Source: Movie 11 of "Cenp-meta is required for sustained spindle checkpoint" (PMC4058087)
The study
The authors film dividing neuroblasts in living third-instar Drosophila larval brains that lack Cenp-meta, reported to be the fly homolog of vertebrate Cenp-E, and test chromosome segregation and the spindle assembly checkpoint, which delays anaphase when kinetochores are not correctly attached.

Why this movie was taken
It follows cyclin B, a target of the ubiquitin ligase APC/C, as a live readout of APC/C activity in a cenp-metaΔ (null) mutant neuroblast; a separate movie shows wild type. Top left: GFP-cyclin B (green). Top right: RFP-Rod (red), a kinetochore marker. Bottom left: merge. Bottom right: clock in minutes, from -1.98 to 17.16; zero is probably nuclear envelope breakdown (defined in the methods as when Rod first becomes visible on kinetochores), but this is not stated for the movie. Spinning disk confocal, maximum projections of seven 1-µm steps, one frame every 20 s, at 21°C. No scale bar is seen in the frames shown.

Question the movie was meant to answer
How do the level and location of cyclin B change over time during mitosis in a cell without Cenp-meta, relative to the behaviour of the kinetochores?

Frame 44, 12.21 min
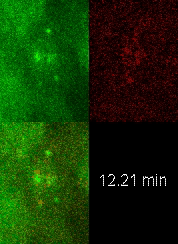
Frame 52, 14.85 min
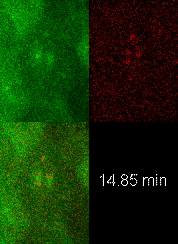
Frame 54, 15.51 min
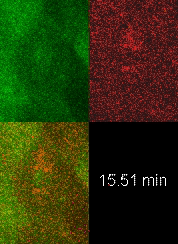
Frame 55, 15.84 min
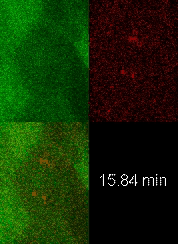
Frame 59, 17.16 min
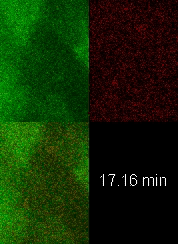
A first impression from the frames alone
Cyclin B is lost from both spindle poles before the equator, the reverse of the study's wild-type neuroblast. Seen: both polar cyclin B dots are clear at 12.54 min and weak at 13.20 min. The far one is gone by 13.86 min and the near one by about 14.5 min, while the equatorial clumps are still clear at 14.19 min and visible at 14.85 min. Neighbouring cells keep their signal, and Rod is visible beside the far pole at 13.86 and 14.85 min, so bleaching or that pole leaving the imaged depth does not easily explain it. From the notes: the wild-type poles keep cyclin B while the equatorial pool fades. Inference: destruction may start at the poles after a long checkpoint-restrained metaphase, the equatorial pool may be protected, or the polar pool may lose its anchor without being degraded. The order could depend on arrest length rather than on Cenp-meta itself.

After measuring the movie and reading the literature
Polar cyclin B fades first, cause unresolved
In the one mutant fly stem cell filmed, the cyclin B dots at the spindle poles vanish from the picture one to two minutes before the signal in the middle, opposite to the one normal cell filmed, but the movie cannot tell whether the protein is lost there or the poles slip out of the imaged depth.

The tests that would decide the cause cannot be run here: the movie is a maximum projection without its z planes, there is no centrosome marker, and only one mutant cell carries cyclin B. The plate-width test of my tilt explanation came out against it.

What is seen is sound. In 1 of 1 mutant cell the upper polar dot holds until frame 45 and then falls 68, 54, 34, 16, 9. It is at background in frames 49-50, while the lower dot is still detectable and goes in frames 51-53. The equator still holds 73-85% of baseline in frames 49-52. In 1 of 1 wild-type cell both poles outlast the equator and collapse shortly before anaphase. Bleaching does not explain it.

The step to "cyclin B is lost at the poles" is open. Some evidence suggests the poles leave the 6 um stack. Projected pole spacing falls from 63.5 to 48.7 px, in both halves, but not in the wild-type cell. The lower dot and a nearby third dot dim and recover before the event, and lower-pole Rod varies with the dot. The upper dot broadens slightly.

Other evidence speaks against it. A tilted plate should look thicker along the spindle; this one does not. The implied pole-to-pole depth is 6.2-6.5 um only if the early spindle sets the length, and 4.4-4.9 um if frames 32-37 do. Depths near 6 um were already implied at frames 39 and 45, when the upper dot was bright. Rod near the upper pole stays visible after its dot has gone. So the spindle may truly shorten, and the upper pole may truly lose cyclin B by destruction or release. Flat cytoplasm in frames 44-50 does not separate these.

I put depth loss at about 45%, local destruction at 25%, release at 20%, and the rest at other causes. Whether delay or lack of Cenp-meta matters is untested.

The source paper plots whole-cell levels only (Fig. 4). The nearest opened papers report both orders in flies: embryos pole-first as cited in PMC11445581, S2 cells centrosome-last in PMC6706241. What would be new is pole-first loss in a delayed neuroblast, in one cell. The authors' own z sections could settle the depth question.

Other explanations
Real local destruction at the poles (about 25%, including cases where only the upper pole is real). For: upper dot lost in about 1.3 min with Rod still beside it; pole-first loss is described for fly embryos. Against: cytoplasm flat in frames 44-50; lower dot intermittent; third dot lost at the same time.

Release from the centrosome or loss of its anchor, perhaps with true spindle shortening (about 20%). For: flat cytoplasm, compact plate, shrinking projected distance. Against: no centrosome marker; does not explain the reversible dips.

Bleaching, scaling or noise (below 5%): neighbours lose little (87 to 78 above background, frames 44-49), and the upper dot is far above the null before and at the null after.

Whether delay length or lack of Cenp-meta matters is untested: one mutant, one wild type, no delayed wild type.

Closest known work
PMC6706241 (opened, passages): in Drosophila S2 cells the centrosomal cyclin B1 pool is the most resistant and outlasts anaphase onset, contrasted there with embryos. Same: the order differs between fly cell types. Differs: cultured cells, no Cenp-meta mutant.

PMC11445581 (opened, passages): states that Drosophila cyclin B disappears first on spindle poles and later on chromosomes (citing Huang and Raff 1999). It also films CENP-E-inhibited human cells, measuring polar chromosomes and not centrosomes.

PMC5007356 (opened, passages): says degradation begins at centrosomes and spindles in fly embryos and human cells.

PMC1171302 (Huang and Raff 1999) and PMC2173543 (Raff 2002): tried, not in the open collection.

Left as new, if real: pole-first loss in a delayed larval neuroblast, one cell.

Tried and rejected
Withdrawn from my first version: that tilt passes the stack span exactly when the dots go. It depends on the reference length, and the plate-width test came out against tilt.

Bleaching: rejected. Sudden focus jump: frame-to-frame change outside the cell shows no peak at frames 43-49.

Tracking errors fixed: search radius at frame 37; one wild-type pole seed.

Third dot as a neighbour's centrosome, hence a depth marker: not proven; its return after frame 54 is marginal (12.4 against null 95% 12.2; 10.4 against 15.1 for frames 55-59).

Anaphase Rod sets as a depth check: too noisy.

